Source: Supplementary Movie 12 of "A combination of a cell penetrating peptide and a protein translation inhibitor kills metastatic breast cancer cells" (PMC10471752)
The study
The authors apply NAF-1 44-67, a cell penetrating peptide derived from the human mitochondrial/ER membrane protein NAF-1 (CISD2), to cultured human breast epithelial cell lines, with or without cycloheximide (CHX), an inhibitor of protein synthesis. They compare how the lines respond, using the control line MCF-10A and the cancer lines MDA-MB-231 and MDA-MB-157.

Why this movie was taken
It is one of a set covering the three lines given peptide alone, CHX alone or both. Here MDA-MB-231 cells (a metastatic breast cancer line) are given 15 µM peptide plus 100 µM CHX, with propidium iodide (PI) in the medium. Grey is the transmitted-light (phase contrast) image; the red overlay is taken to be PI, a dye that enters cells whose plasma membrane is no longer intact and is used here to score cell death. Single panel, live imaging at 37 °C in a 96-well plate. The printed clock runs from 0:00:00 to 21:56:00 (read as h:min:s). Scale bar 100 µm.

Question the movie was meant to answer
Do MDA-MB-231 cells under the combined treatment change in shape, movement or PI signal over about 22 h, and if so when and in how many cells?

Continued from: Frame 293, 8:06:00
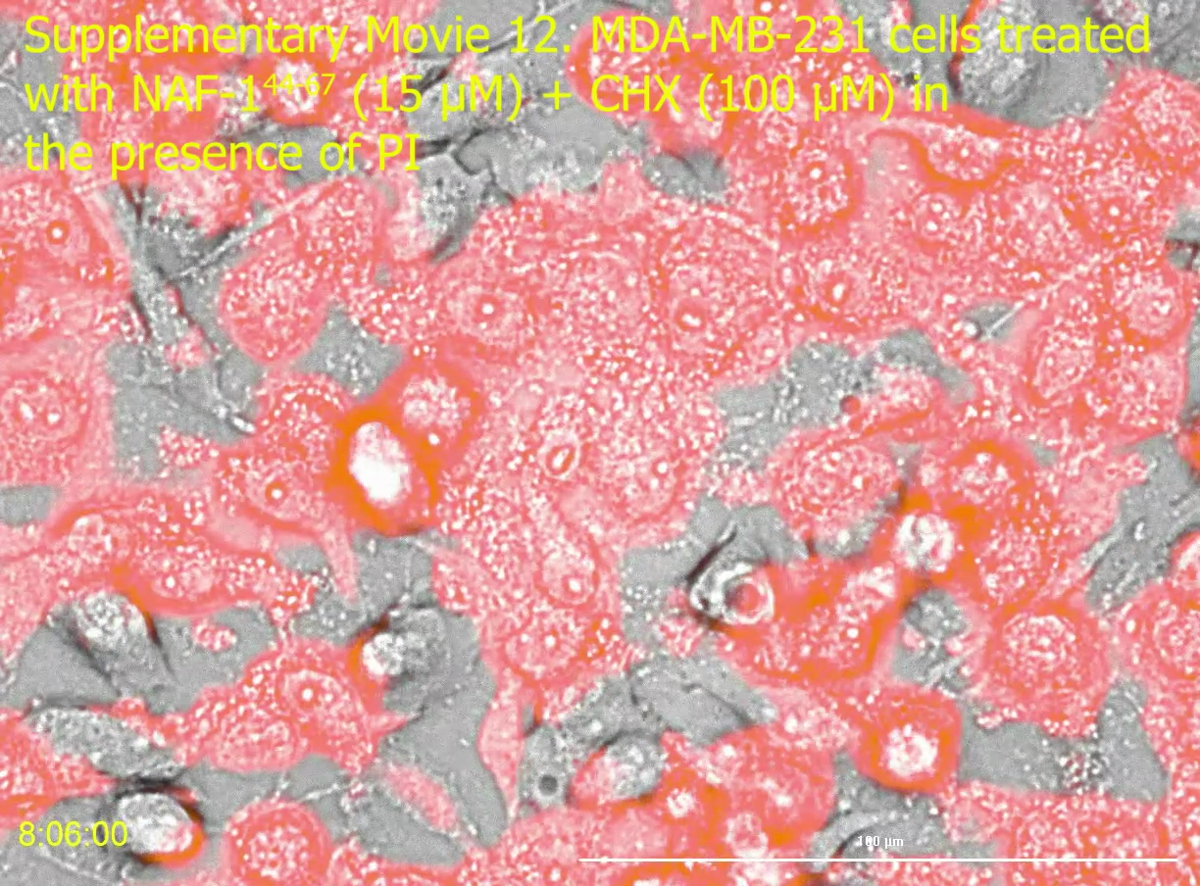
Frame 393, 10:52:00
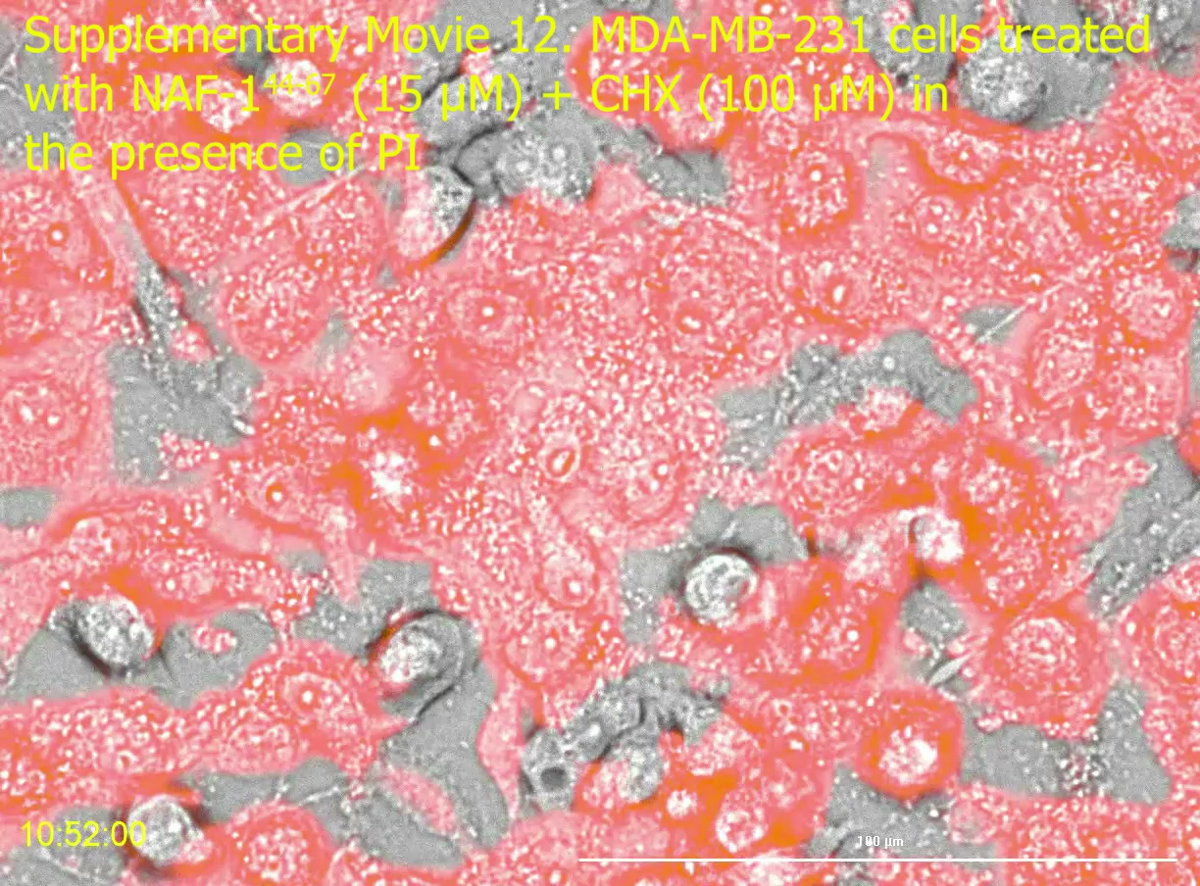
Membrane failure has slowed to the last few holdouts, because most cells have already lost their barrier. The granular, oval cell at the lower left still excludes PI at 9:00 but is stained, broad and smooth-edged by 9:30. The thin spindle at the upper left, which had outlasted its dying neighbours, also admits PI in that window along a swollen, smooth process, so its resistance too was a delay. The very refractile round cell left of centre loosens by 9:00 and keeps losing its compact form, probably as cortical tension collapses.

Other survivors contract without leaking: the round cell near the centre becomes compact and granular, and a flat cell at the upper middle draws in by 10:52. The bulged cell left of the bottom cluster still shows no clear filling with PI, almost 3 h later. These cells can evidently still remodel their shape, probably through actomyosin, but whether they will recover is unclear. Blocked synthesis may limit repair; this movie cannot separate that from delayed peptide damage.

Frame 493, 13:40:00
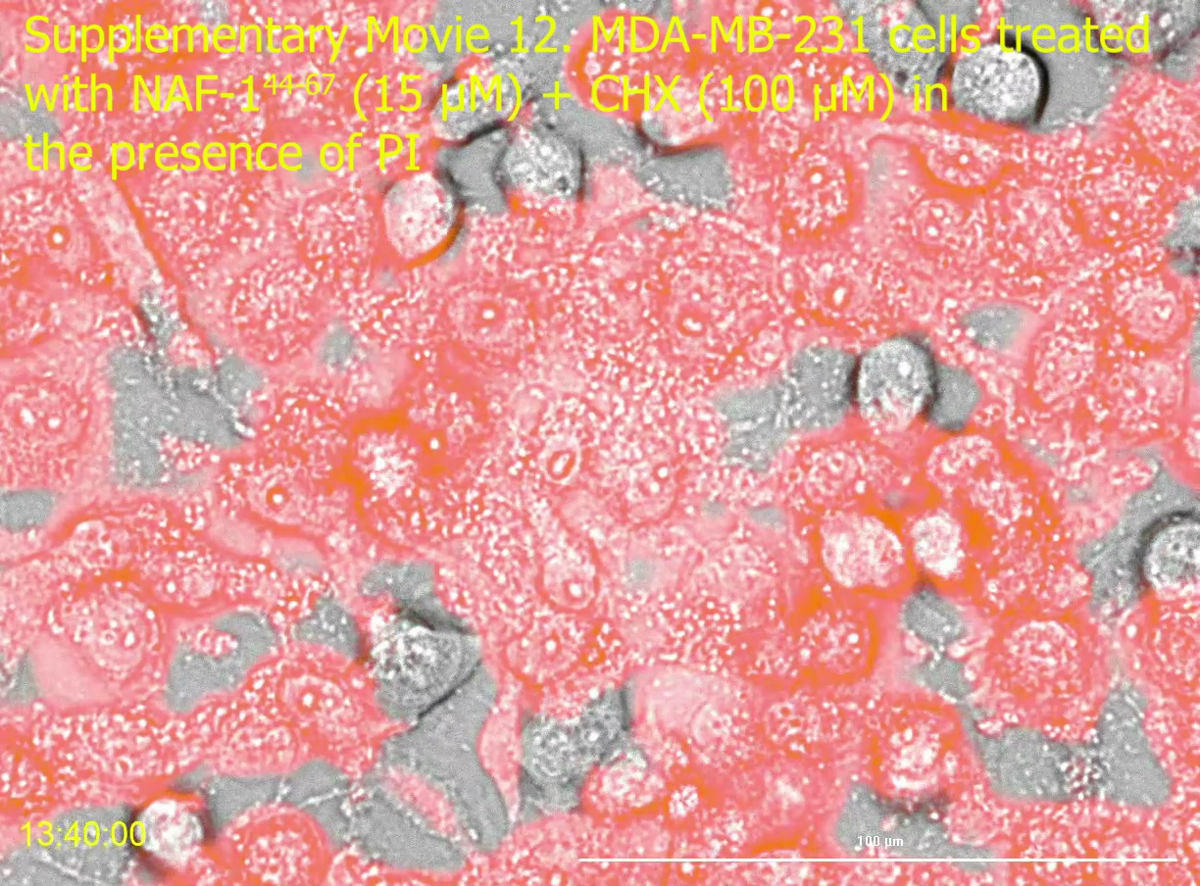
The remaining MDA-MB-231 cells are passing through the same two steps, contraction and then rupture, but hours later than their neighbours. The compact cell near the centre swells with a smooth bulge by 11:20 and is broad and PI-positive by 11:48. The refractile cell at the lower left excludes PI until 12:18, then is stained and ballooned by 12:46. A rounded cell in the bottom cluster follows by 13:14 and keeps spreading as its membrane gives way.

Meanwhile, cells that were still spread become rounded: the upper-middle cell by about 12:18, the granular cell above the right-hand cluster by 12:46, and the one near the right edge by 13:14. All three still mostly exclude PI, so they probably retain enough ATP and actomyosin to contract as adhesion fails, perhaps helped by late apoptotic signalling.

The bulged cell left of the bottom cluster loses its compact form yet still excludes PI, so its loosening precedes any leak.

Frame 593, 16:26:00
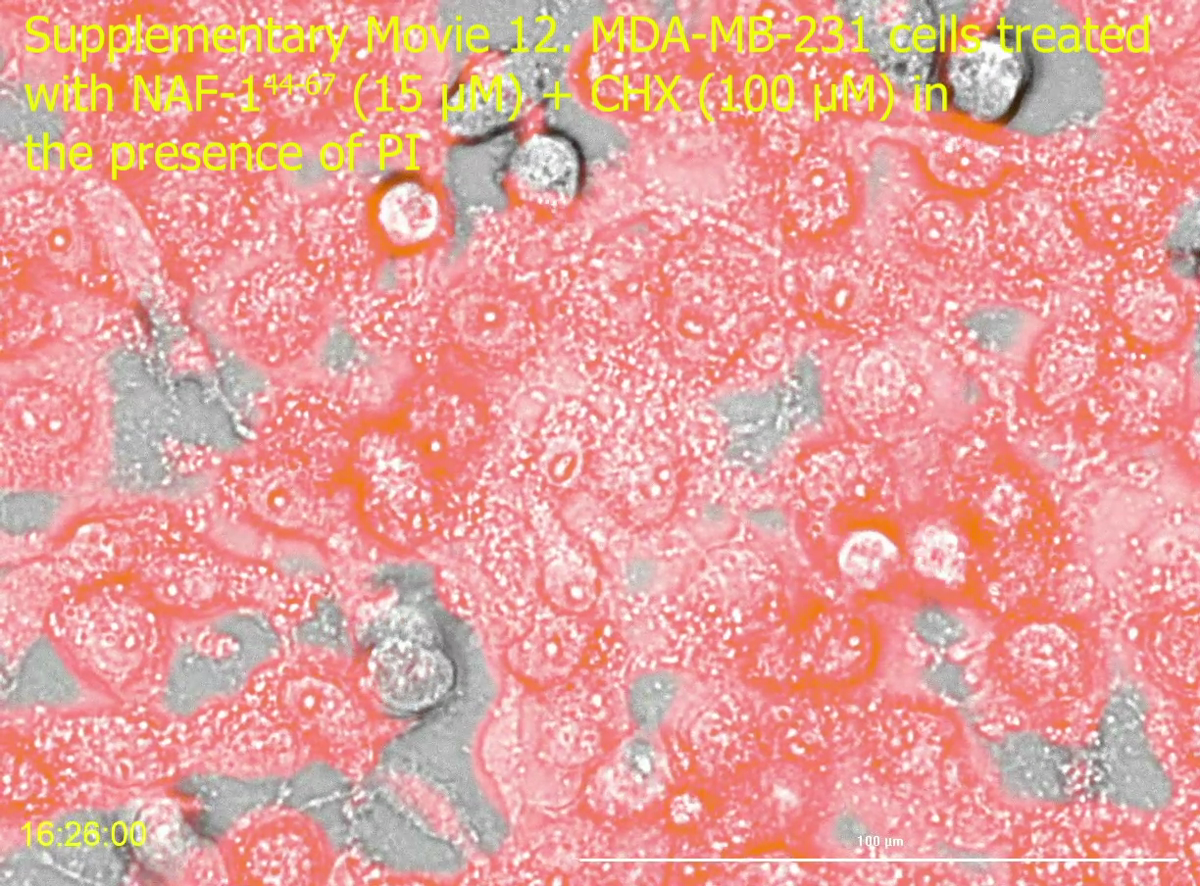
The contracted holdouts are now rupturing after variable delays. The cell near the right edge excludes PI at 14:06 but is stained beside a broad, smooth bulge by 14:34, within about 80 min of rounding up. The one above the right-hand cluster lasts nearly 3 h: it loses its crisp edge by 15:04, then is broad and PI-positive by 15:34. The flat, vacuole-bearing cell at the left edge of the bottom cluster fills with PI and broadens by 14:34. Cortical collapse and water entry probably drive these endings.

The long-bulged cell, farther to the left, still largely excludes PI. It draws in to a narrower body by about 15:04 and is rounder by 16:26, almost 10 h after it bulged, so a bulge can precede any rupture by many hours. The upper-middle cell also becomes rounder without filling. Both probably retain some ATP-driven contractility.

Not every cell swells. One in the right-hand cluster and another at the upper left shrink over hours into compact, bright-edged bodies in PI-positive surroundings, raising the possibility of condensed, apoptosis-like death, although PI from underlying dead cells makes their membrane state uncertain. CHX may shorten survival, but cannot be singled out here.

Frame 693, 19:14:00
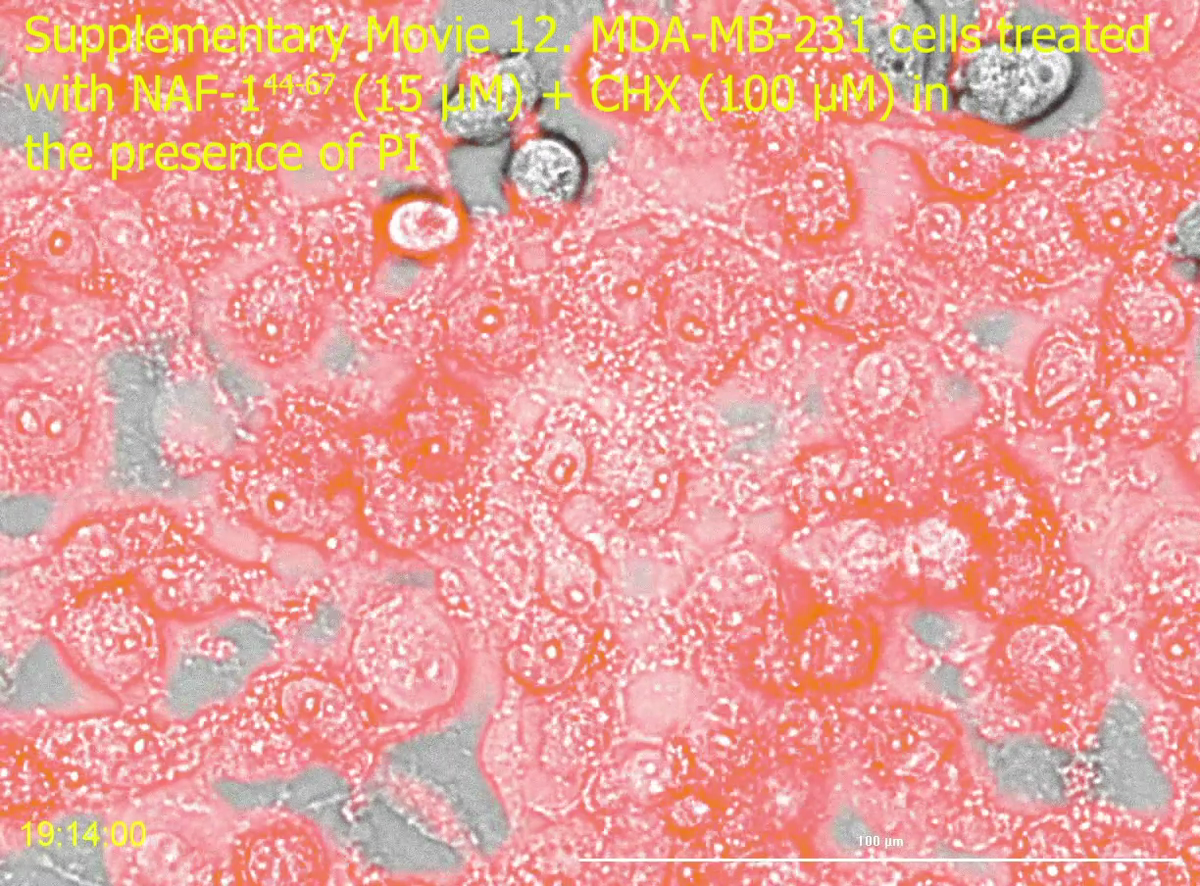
Most of the remaining contracted cells have now ruptured. The long-bulged cell, left of centre and still PI-negative at 16:26, is broad, smooth and stained by 16:40, then barely changes, so about 10 h of bulging and contracting ended in abrupt collapse rather than recovery. The rounded cell at the lower left fills and balloons between 16:46 and 17:20. The small cell near the bottom centre excludes PI until 18:20, but is stained beside a smooth bulge by 18:46. Water entry after loss of the barrier and cortical support probably drives all three.

The compact body in the right-hand cluster loosens from 16:54 into a broad granular mass, so its condensation was not a stable endpoint, weakening my apoptosis-like reading there. The upper-left body stays compact.

In the left-hand gap, a smooth bulge grows slowly from about 17:50 and is only faintly PI-positive at 19:14, probably dead-cell membrane still ballooning.

A few cells near the upper edge still exclude PI. The upper-middle one stays tightly round, while the upper-right one becomes oval, with clear vacuole-like spots by 19:14, suggesting stress rather than recovery.

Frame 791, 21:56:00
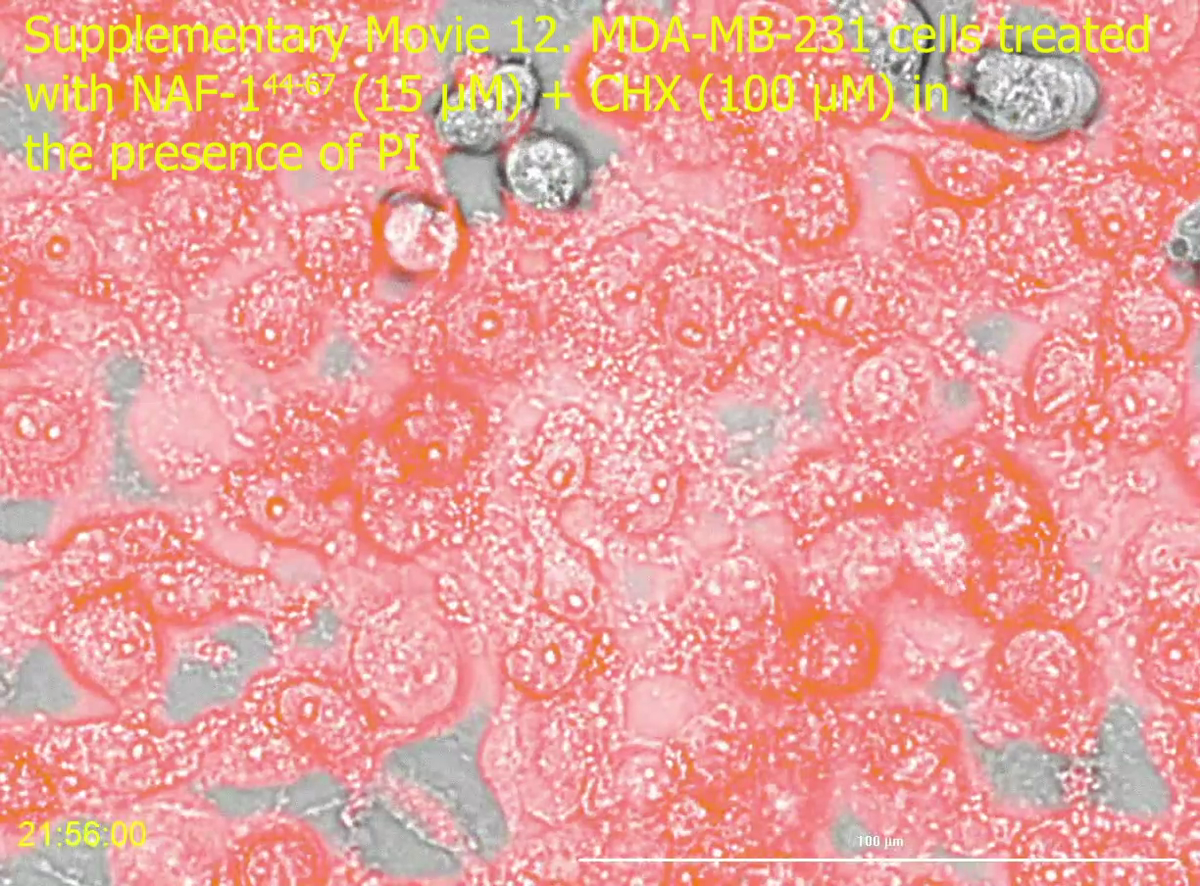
Death has nearly run to completion: the MDA-MB-231 cells have almost all lost their membrane barrier, with PI over about 92% of the field, and what changes now is mostly the remains. The bulge in the left-hand gap enlarges and stains clearly by 19:40, then changes little after about 20:34, as expected if water entry into dead-cell membrane slows once gradients dissipate. In the right-hand cluster, part of the granular mass flattens by 20:34 beside a new smooth, stained area, consistent with late collapse.

The upper-left compact body gradually becomes rounder, less refractile and more granular by 21:56, so its condensation was not a stable endpoint either, which further weakens the apoptosis-like reading.

A handful of cells along the upper and right edges still exclude PI. The upper-middle one stays round and the upper-right one becomes coarsely granular, so they are intact but not recovering; lower peptide uptake or better repair might explain their survival.

In the companion movies of this line, CHX alone leaves essentially no PI-positive area over about 20 h, while peptide alone kills most cells, covering half the field only by about 5:38 against about 2:22 here. The peptide therefore appears to be the killer and CHX an accelerant at most, on one field per condition.

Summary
NAF-1 44-67 plus CHX kills MDA-MB-231 cells mainly by loss of the plasma-membrane barrier, probably through membrane, mitochondrial or ER damage with limited capacity for repair. All visible cells excluded PI at 0:00. One rounded cell failed within minutes; then a burst between about 0:30 and 0:50 took well over a dozen cells, including spread ones. PI covered about 5% of the field at 0:32, 29% at 0:46, half by 2:22, 65% at 5:20 and 92% at 21:56. Some early spindle cells became granular and leaked within about 4 min, without first contracting. Later cells often drew in, rounded up or blebbed first, probably through actomyosin contraction and weakening adhesion, then admitted PI and usually broadened, minutes to hours afterwards. In at least one cell, broadening continued after PI entry, as expected if water enters a breached cell. About ten holdouts remained at 13:40, and about five, along the upper and right edges, at 21:56. Dead cells mostly stayed in place with visible nuclei and nucleoli, which favours a lytic end over classical apoptosis.

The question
The movie answers when and how widely these cells change clearly, but why only partly. PI uptake begins within minutes, surges before 0:50, includes most cells by 5:20 and nearly all by 21:56. Shape changes include granularity, contraction, rounding, blebbing and ballooning. Movement is mainly early shifting of rounded cells and re-spreading of a few; I saw no clear division or sustained migration. Cell counts are approximate, because stained cells merge and an early focus change alters outlines; field coverage includes swelling as well as new deaths.

The study's other movies narrow the cause. With CHX alone, MDA-MB-231 cells round up and contract over about 20 h but almost none of the field stains, so contraction by itself is not death and may partly be a CHX effect. With peptide alone, staining starts between about 1:06 and 1:40, covers half the field by about 5:38 and 77% by 13:34, against 82% here at 13:40. The peptide is therefore sufficient to kill; CHX appears to hasten death without being required, and new protein synthesis is not needed for it. MCF-10A cells given both stay spread for about 20 h with only a few stained bodies (about 3 to 4% of the field), which supports selectivity. Each comparison is one field, densities differ, and the clocks may not start equally soon after drug addition.

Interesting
1. Neighbouring cells failed hours apart, some after contracting and some without. Peptide uptake, repair capacity or cell-cycle stage may set the delay. The variation is clear; its cause is a guess. Labelled peptide with a cell-cycle reporter, tracked to PI entry, would test this.

2. The small round cell left of the bottom cluster bulged by 6:42, later broadened and contracted again, and filled with PI only between 16:26 and 16:40, about 10 h after bulging. Its membrane may have detached from the cortex long before it ruptured; in ferroptosis elsewhere, ESCRT-III repair delays bursting (PMC8167089). I am fairly sure of the sequence, in one cell, and unsure of the mechanism. Imaging membrane, F-actin and ESCRT-III reporters, with calcium buffering or myosin inhibition, would help.

3. Dead cells joined into patches, which could mean that damage spreads, as in ferroptosis elsewhere (PMC11947162). The evidence here leans against it: during the early burst several new deaths began 20 to 40 µm from any stained cell, and between about 0:52 and 5:26 the 23 newly stained patches were no nearer to stained cells than random unstained points. That sample is small, so crowding is the simpler reading rather than a proven one. Tracking more fields with randomized positions, then adding ferrostatin-1 or an iron chelator, would test spread and its chemistry; a caspase inhibitor would test apoptotic input.

